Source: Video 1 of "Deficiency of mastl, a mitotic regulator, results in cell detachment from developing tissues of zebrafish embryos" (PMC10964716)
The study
The authors examine how loss of mastl, which encodes a kinase acting in mitotic progression, affects cells of the chordo-neural hinge (CNH), the primordium of axial tissues in the tailbud, by live confocal imaging of mutant and sibling embryos.

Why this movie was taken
It follows an individual CNH cell, probably in a normal sibling embryo as comparison for mastl kt441b homozygotes (genotype not printed). Green is Kaede driven by the foxa2 promoter, marking CNH cells; magenta is Histone H2A-mCherry, marking nuclei and chromosomes. Three linked views of one stack are shown: a main view with orthogonal views to its right and below; white crosshairs appear to mark the position being followed. A small embryo drawing with an orange box, where present, appears to show the imaged region. Imaging was during about the 8 to 16-somite stage, with stacks every 3-4 min; no clock or scale bar is visible in the frames supplied.

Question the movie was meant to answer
How do the position and nucleus of the followed cell change over time relative to the CNH?

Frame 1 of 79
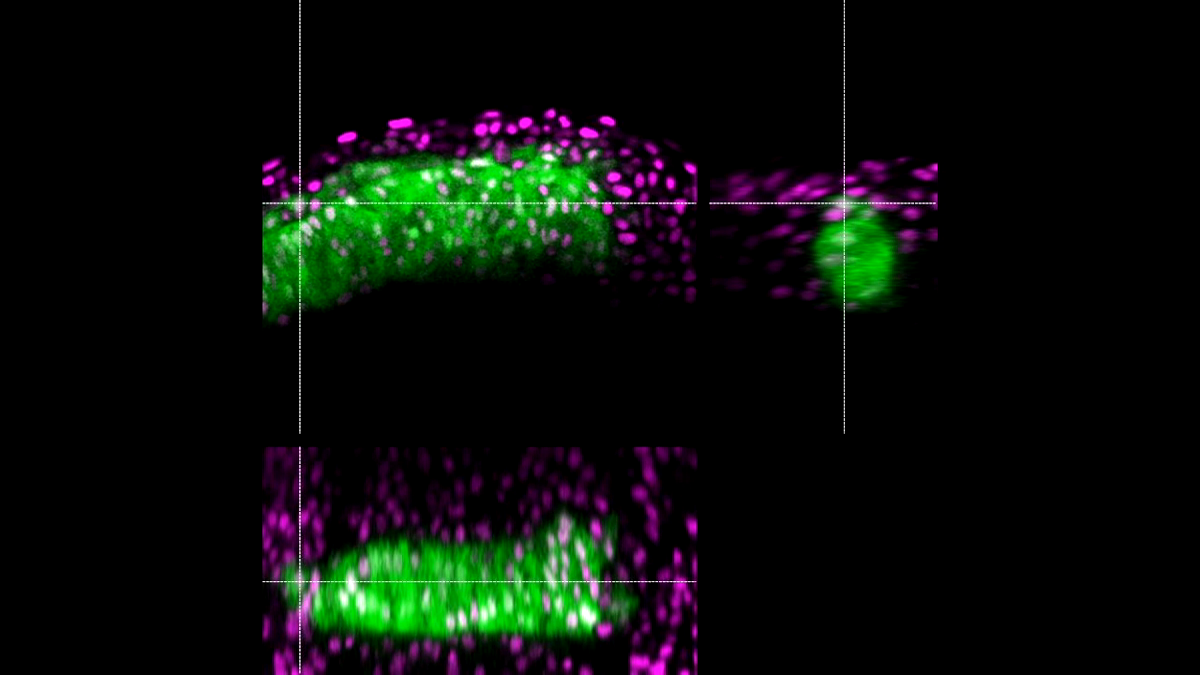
The zebrafish tailbud is extending the body axis, and its chordo-neural hinge (CNH) supplies cells to midline tissues. In other work, cells leaving the hinge join the notochord while the hinge itself is carried posteriorly; floor plate and hypochord cells, by contrast, mostly stay beside the advancing hinge by crawling posteriorly along the notochord [PMC12309693]. Growth therefore depends on both cell movement and accurate division. Mastl kinase (Greatwall) supports division by restraining the phosphatase PP2A-B55, so Cdk1 substrates stay phosphorylated through mitosis [PMC6282046]. This movie, probably of a normal sibling, asks where one cell goes relative to the CNH and whether its nucleus divides normally or changes shape.

At the start, foxa2-driven Kaede fills a continuous midline rod, round in cross-section, that runs out of the field at one end and stops bluntly at the other. The blunt end, slightly flared in the lower view and bordered by Kaede-negative nuclei, is probably the posterior hinge region. The marked position lies far from it, in a small Kaede-positive cap over the rod, which suggests a floor-plate location if the outer side is dorsal. H2A-mCherry shows mostly discrete, rounded or oval nuclei, as expected if most cells are in interphase. The marked cell's nucleus is a pale oval, dimmer than its neighbours and partly hidden by the crosshair, so it cannot be staged, and a single frame cannot show whether this cell came from the hinge.

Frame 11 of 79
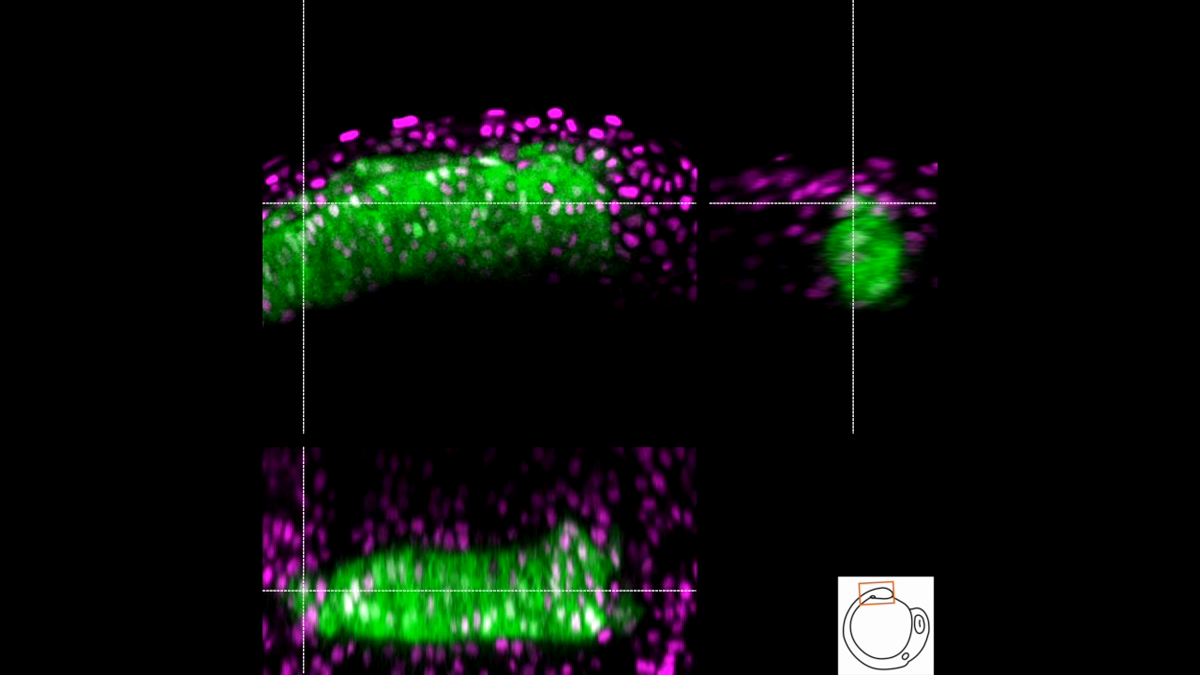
The followed cell behaves as part of a cohesive midline tissue, with no sign of independent migration. It is still in the small Kaede-positive cap over the rod, far from the blunt hinge end, and its slight displacement is matched by a similar sideways shift of the rod. Bulk movement or drift therefore explains most of its apparent travel, and adhesion to its neighbours probably carries it along. The embryo drawing places the field over the tailbud, with the tail tip beyond the blunt end. That supports reading this end as posterior and the cap as dorsal, probably floor plate.

Behind the hinge, Kaede-negative nuclei change arrangement more than the overlying flat surface nuclei. Tailbud progenitors are known to exchange neighbours, although tissue moving through the optical plane could contribute. At the followed position, H2A-mCherry shows no clear condensed plate or separating chromosome sets, so no division is evident, but its nucleus remains too blurred to stage.

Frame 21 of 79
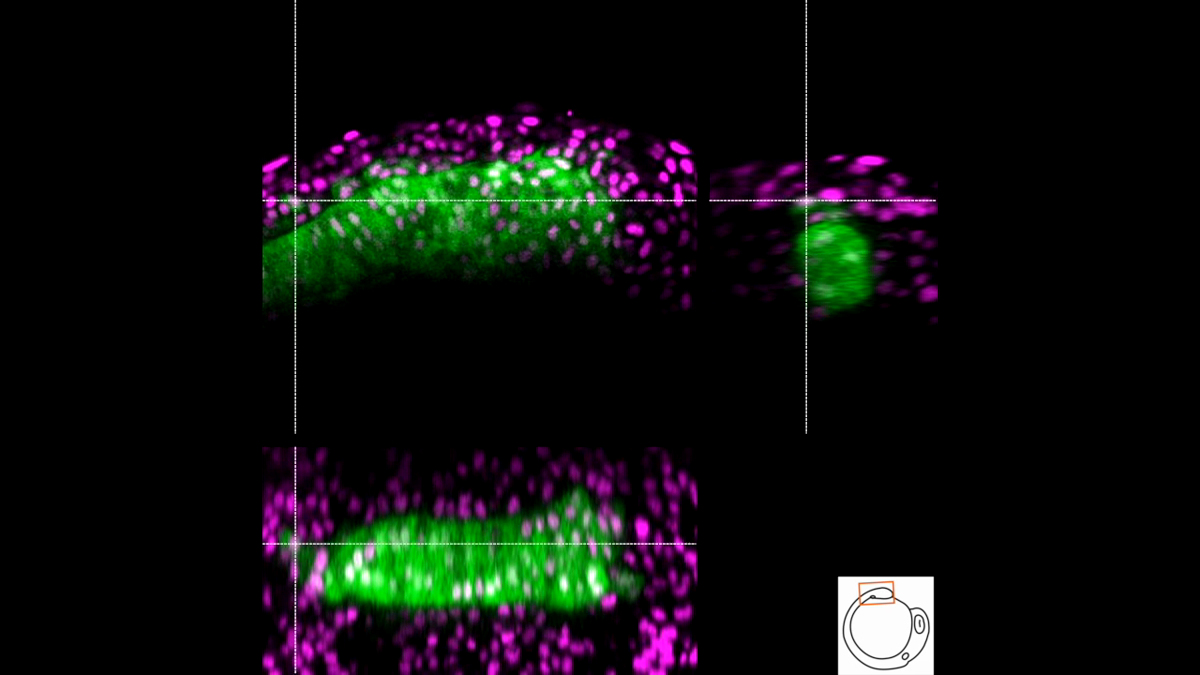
The followed cell now looks like part of a tissue separate from the rod, which strengthens the floor-plate reading. In cross-section, a dark gap lies between its thin Kaede-positive cap and the rod, probably the boundary between floor plate and forming notochord. Nuclei in the anterior rod are elongated across the axis, as expected of notochord precursors intercalating into a stack.

The rod has shifted sideways, this time in the opposite direction to the earlier drift, and this bulk movement accounts for nearly two thirds of the cell's sideways travel. The marked position has gone further and now lies over the rod's flank. The rod has also dropped inward while the cell kept its level, so the two are farther apart. The cell may be shifting within the floor plate, though tissue tilt or tracking error could also produce this modest offset. It is also slightly farther from the blunt hinge end.

Because the main view follows the cell's depth, it now cuts a more lateral plane, so nuclei behind the hinge cannot be compared with the previous view and neighbour exchange there can't be judged over this step. The marked H2A-mCherry signal remains faint and compact, with no evident division.

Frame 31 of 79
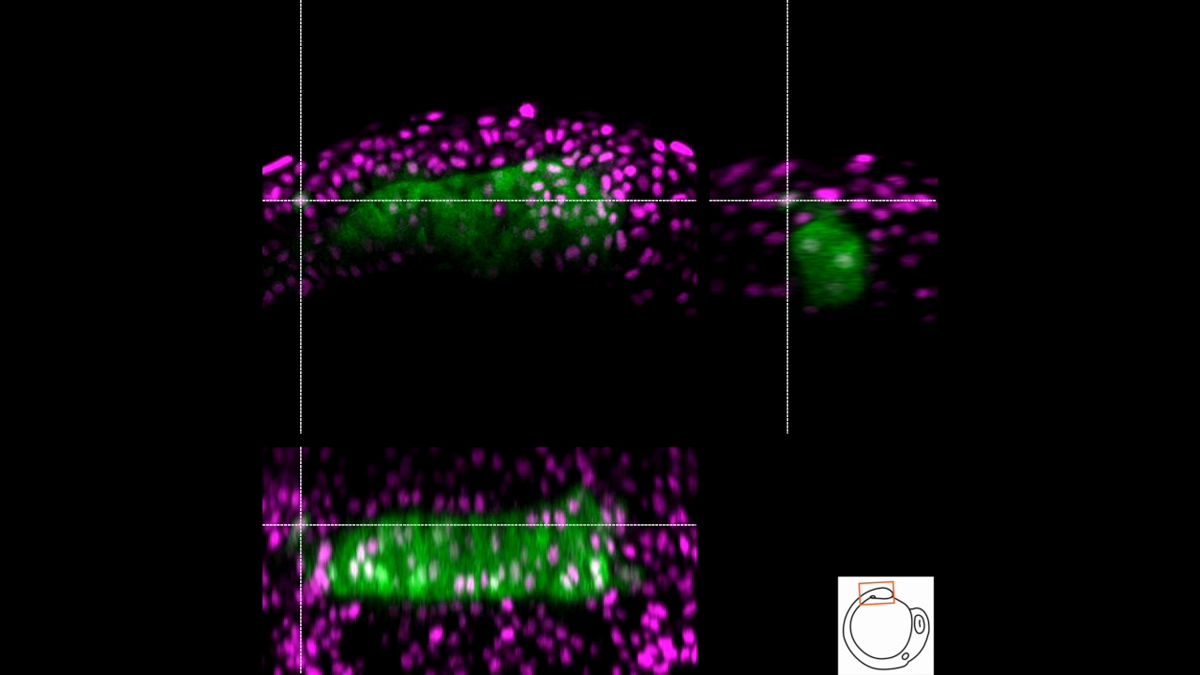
The followed cell is moving sideways relative to the midline, so it is no longer simply being carried with the tissue. In cross-section the rod shifts only slightly, while the cell travels farther the same way and now sits just beyond the rod's flank as a small Kaede-positive body among Kaede-negative nuclei. Its distance from the hinge has barely changed, so this displacement is mainly lateral. My earlier emphasis on bulk drift doesn't hold for this interval, and a settled floor-plate identity is less secure.

Weaker adhesion to midline neighbours or active migration could explain the separation, but so could local rearrangement or crowding. Kaede is stable, so its presence shows foxa2-driven expression at some point, not current midline identity. The rod's anterior part vanishes from the main view because the plane has followed the cell off-midline.

The cell's compact H2A-mCherry signal still shows no division. Side-by-side nuclei in the overlying tissue look like pairs, but such pairs were present earlier too and are probably just neighbours. In the surface layer above the hinge, one cell stands out with a large, very bright, smooth-edged nucleus, which could be condensing its chromatin.

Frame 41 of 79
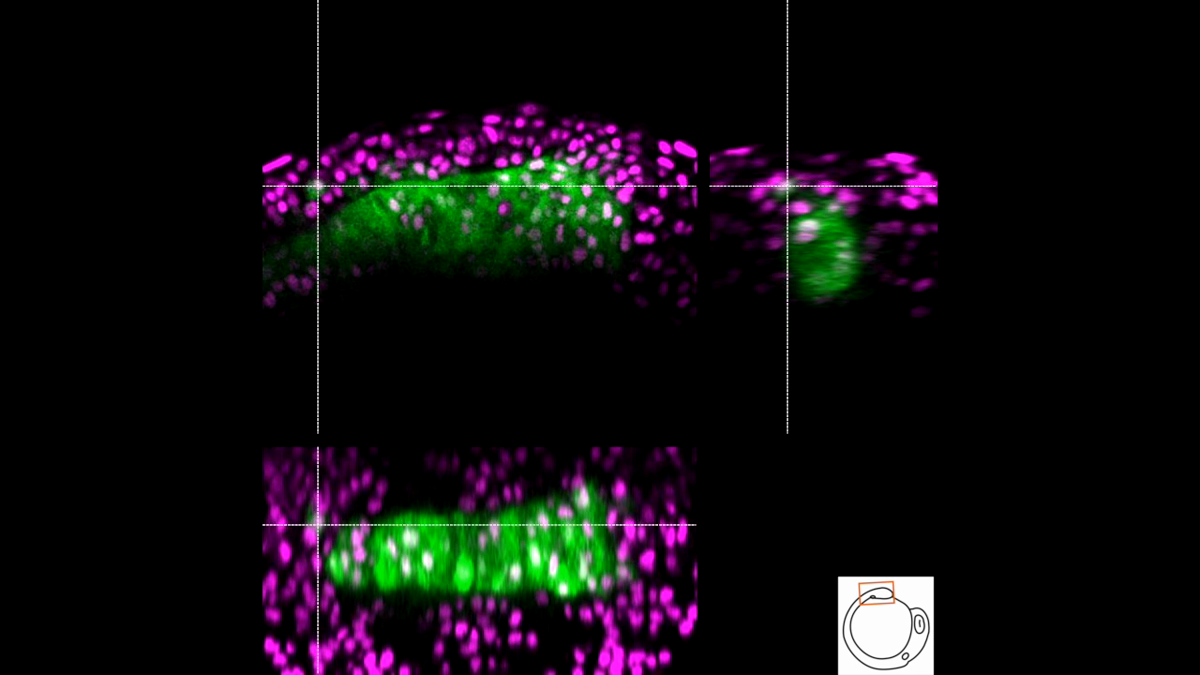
The followed cell has stopped moving sideways and now moves along the axis toward the hinge and outward, away from the yolk. It goes farther than the tissue around it. Nearby and deeper nuclei and the hinge end shift posteriorly by well under half as much, while much of the outward movement is shared with the top of the rod. Its depth is unchanged and the rod has shifted slightly toward it, but the cell still sits just beyond the rod's flank, so most of the lateral separation is kept. The rod's anterior part re-enters the plane because of that small shift.

The hinge end advances less than the cell, so their separation shortens slightly. Surface and deep nuclei move posteriorly at similar rates, so the tissue shows no clear sliding of one layer under the other, and carriage alone does not explain the cell's step. It may be rearranging past its neighbours. In other work floor plate cells crawl posteriorly along the notochord [PMC12309693], but no protrusion is resolved here and this cell is not in contact with the rod.

Its chromatin now forms a small, compact, bright spot at one side of a rounded Kaede-positive body. That could be an eccentric or condensed nucleus; no separating chromosome sets are visible.

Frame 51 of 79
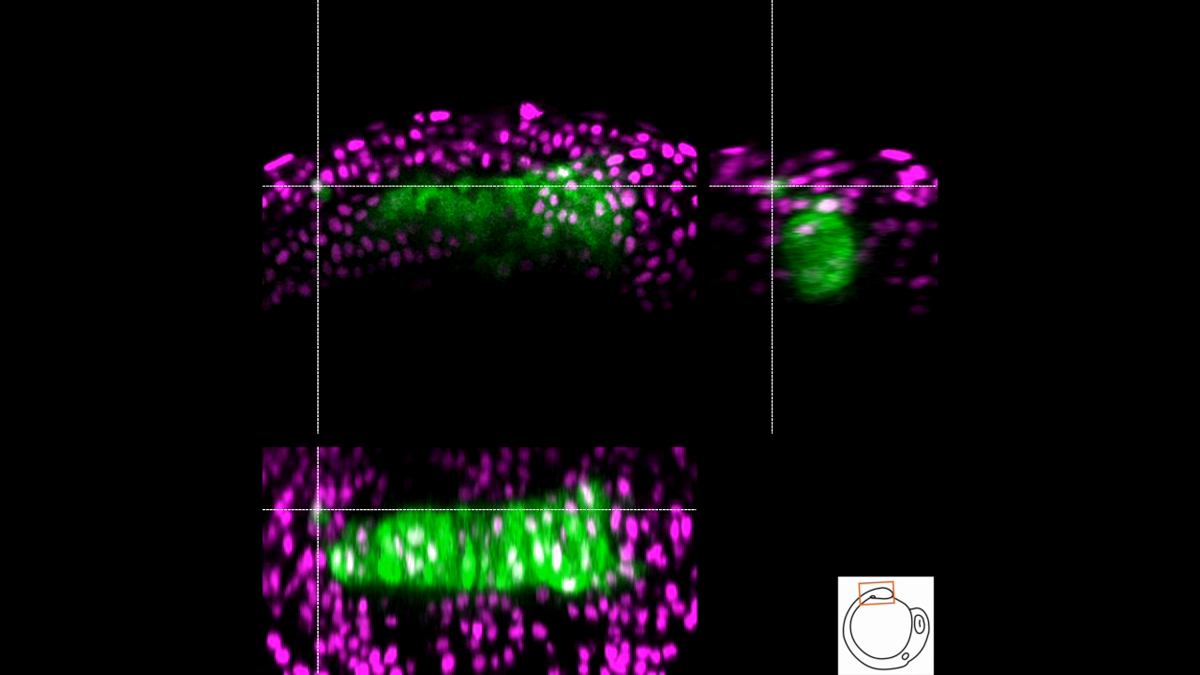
The followed cell is separating farther from the midline. In cross-section it moves farther sideways than the rod, which shifts the same way by only about a fifth as much, and ends clearly beyond the rod's flank with Kaede-negative nuclei nearby. Its depth below the surface and axial position are unchanged, and its distance from the hinge grows only slightly as the hinge advances. Lateral displacement, which paused at frame 41, is the longer trend. A Kaede-positive, H2A-mCherry-bright nucleus now lies directly above the rod, closer to where floor plate would be expected. This makes floor-plate identity for the followed cell less secure. Neighbour exchange or crowding in the adjacent tissue could carry it outward; active migration is possible but unproven.

The plane through the cell now passes Kaede-negative nuclei, possibly paraxial mesoderm, beside the anterior rod but still cuts the Kaede-positive hinge, consistent with a broader hinge than anterior rod. The cell's chromatin stays a compact bright spot, with a dimmer Kaede-positive lobe beside it that contains little H2A-mCherry. Such an off-centre, compact nucleus could belong to a moving cell or one beginning to die; no division is visible.

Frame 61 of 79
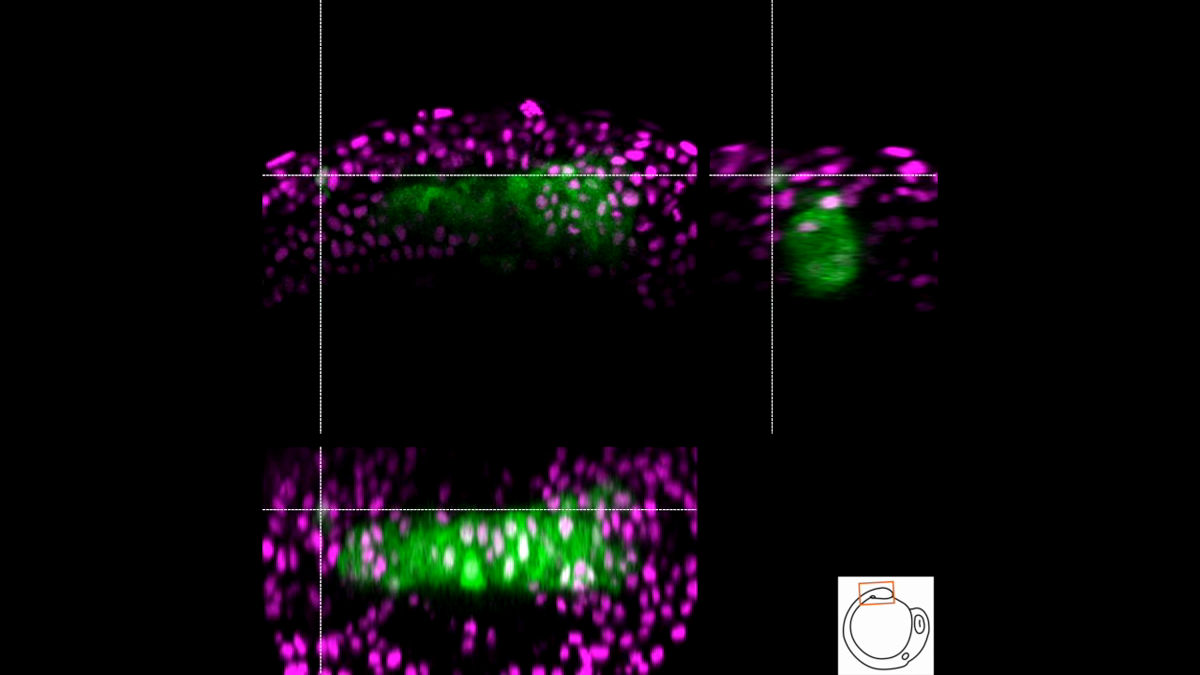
The followed cell is now moving away from the notochord rod mainly outward, deeper into the overlying tissue. Its lateral position is fixed, while it shifts outward about three times farther than the top of the rod or the surrounding nuclei, so neither bulk drift nor thickening of the whole tissue accounts for most of the move. The rod also shifts slightly away from it sideways, widening the gap. Outward movement now matters as much as lateral displacement.

Position among Kaede-negative nuclei near the surface further weakens a floor-plate identity. Exchange with its neighbours could lift the cell; active migration, expulsion from the floor plate or a tracking error remains possible. The cell and hinge both advance only slightly posteriorly, so their separation is nearly constant.

The cell itself has become irregular. Its chromatin is no longer a single bright spot but a paler, uneven patch, and its Kaede extends as a thin tail toward the rod, or as a small piece lying beside it. A trailing process of a moving cell or early fragmentation could give this shape. The Kaede looks fainter, but the rod dims too, so bleaching or optics could explain that part. No division figure is visible.

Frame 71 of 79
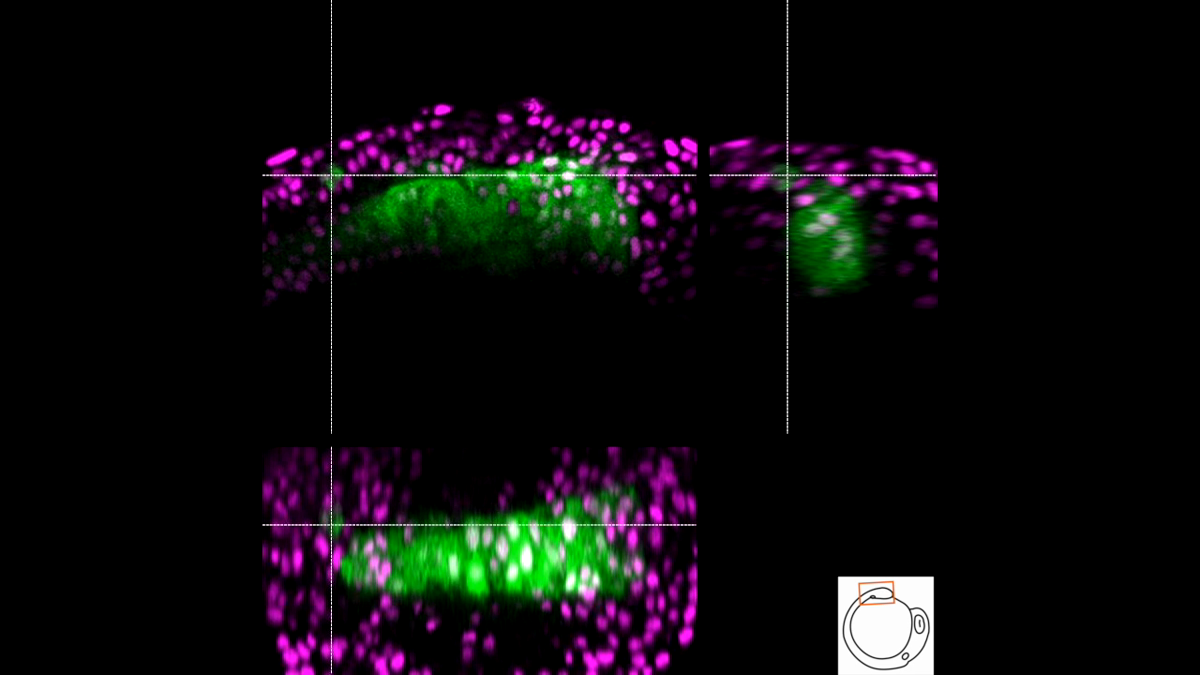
The followed cell appears to be breaking up or splitting into lobes. Its Kaede now forms two or three separate patches around the marked position, stacked as an outer and an inner lobe in cross-section, and no nucleus fills the space between them. Only a pale speck of H2A-mCherry remains beside one lobe, while neighbouring nuclei stay bright and sharply outlined, so focus or dimming alone is an unlikely cause. Together with the compact and then patchy chromatin of the previous views, this fits a dying cell fragmenting. A branched migrating cell, or two small cells lying together, is also possible; a division would be expected to leave two clear chromatin masses, which are not seen. No death marker was imaged.

The remnant's marked position has moved back toward the midline, several times farther than the rod in the same direction, and posteriorly. It still lies outside the rod's flank and keeps its outward level. Because the mark now sits between lobes, part of this shift may come from the change in shape. The hinge end barely advances, so the distance to it shortens slightly.

The plane now cuts a thin Kaede-positive layer above the rod, separated from it anteriorly but merging with it at the hinge. This fits floor plate and notochord meeting at the CNH. In the surface layer above the hinge, a large nucleus has ragged, frayed chromatin.

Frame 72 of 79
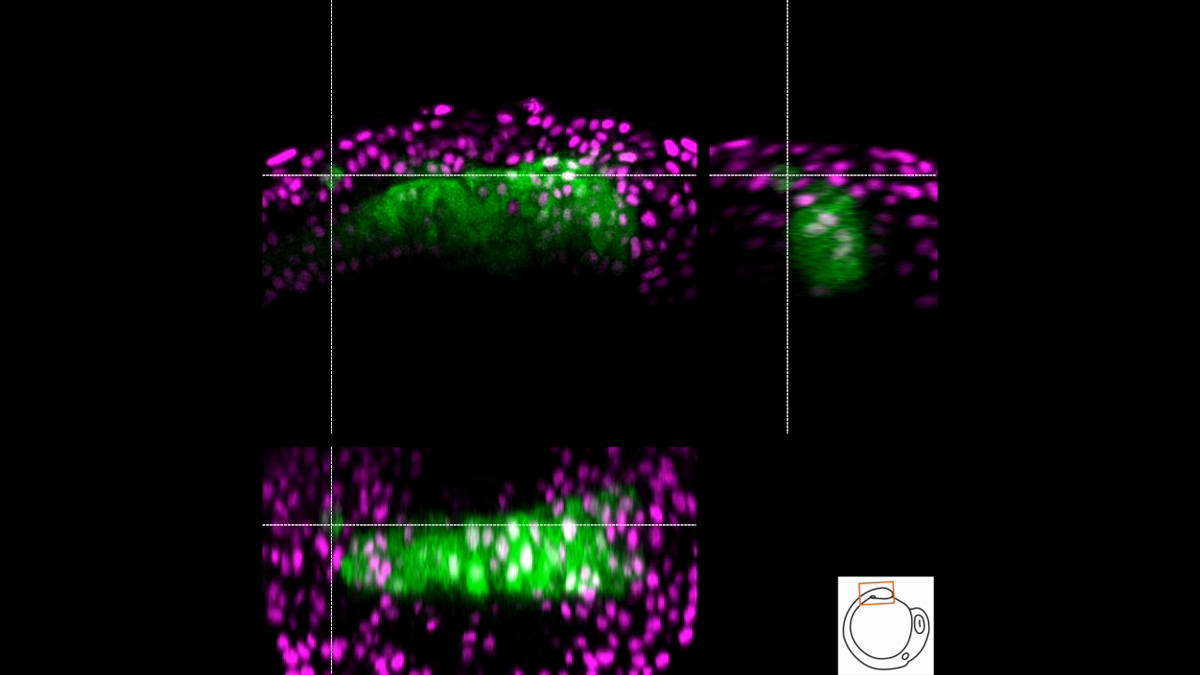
This frame repeats the stack just described, so it carries no new biology: the lobed Kaede remnant, the rod and every surrounding nucleus are unchanged. It is not evidence that the cell has paused. Each earlier stack was likewise held for ten frames, so the views described so far are eight time points. If they are consecutive stacks taken every 3-4 min, all the changes from the first view to this one took only about 21-28 min. The cell's move from the midline cap and its change to lobes are therefore fast, and each step between views is a single imaging interval.

The surface cell above the hinge has bright, ragged, clumped chromatin, unlike the smooth oval nuclei nearby. A nucleus at this place was smooth and very bright at frame 31, pointed at 51, ragged at 61 and frayed now, a sequence of roughly 12-16 min. Condensation entering mitosis or early nuclear breakdown in a dying cell both fit; without chromosome alignment or detached fragments, the two can't be separated.

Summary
The tailbud lengthens the axis as its hinge supplies midline tissues; in other work it adds cells to the notochord while floor plate cells crawl posteriorly to keep up [PMC12309693]. Here the foxa2-driven Kaede rod, probably forming notochord, stayed continuous with the broader hinge as its blunt end advanced slightly. Each stack is held for ten frames, so the movie contains eight time points; at one stack every 3-4 min it spans about 21-28 min if none were skipped.

The followed cell began in a Kaede-positive cap over the rod (frame 1), and a gap separated cap from rod by frame 21. It moved laterally beyond the rod's flank by frame 31 and posteriorly and outward by 41, keeping most of that lateral offset. It moved further laterally by 51 and outward by 61. Its chromatin became a compact off-centre spot (41-51), then a paler uneven patch (61). By 71 its Kaede lay in separate lobes with almost no nuclear signal. Relative to its neighbours it moved too far for passive carriage alone, but directed migration was not shown.

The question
Position is reasonably clear. The cell was far from the hinge from the start and stayed at nearly the same axial distance throughout, varying by only a few percent, because both moved posteriorly. It did not visibly leave or rejoin the hinge. Relative to the rod, it went from above the midline to beyond the flank and outward among Kaede-negative cells, farthest around frame 61 and slightly reversed by 71. It probably left a floor-plate position, though its identity is unproven.

The nucleus is partly answered. It was a pale oval at first, then compact, then patchy, and was nearly lost as the cell became lobed. This fits death by fragmentation better than division, since no plate or separating chromosome sets appeared. The crosshair hides part of it, and a brief mitosis between stacks could be missed. Genotype and origin in the hinge remain unverified.

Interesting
1. The followed cell leaves the midline cap before it becomes lobed and loses its nuclear signal (frames 21-71). It may be dying after expulsion from the floor plate; a branched migrating cell or a tracking error could look similar. Confidence is moderate. A caspase reporter with a membrane marker, and later stacks, would test it.

2. A surface cell above the hinge has a smooth bright nucleus at frame 31 that turns ragged and frayed by 61-71, about 12-16 min in all. Entry into mitosis and early death both fit. Confidence is low. Later stacks or phospho-histone H3 staining would separate them.

3. The followed cell takes posterior and outward steps two to four times larger than nearby nuclei (frames 31-41 and 51-61), while surface and deep nuclei move at similar rates. The cell is therefore moving through its tissue, and no shear between layers is needed. Confidence is moderate, since the plane changes with the cell. Tracking all nuclei in 3D would measure this.

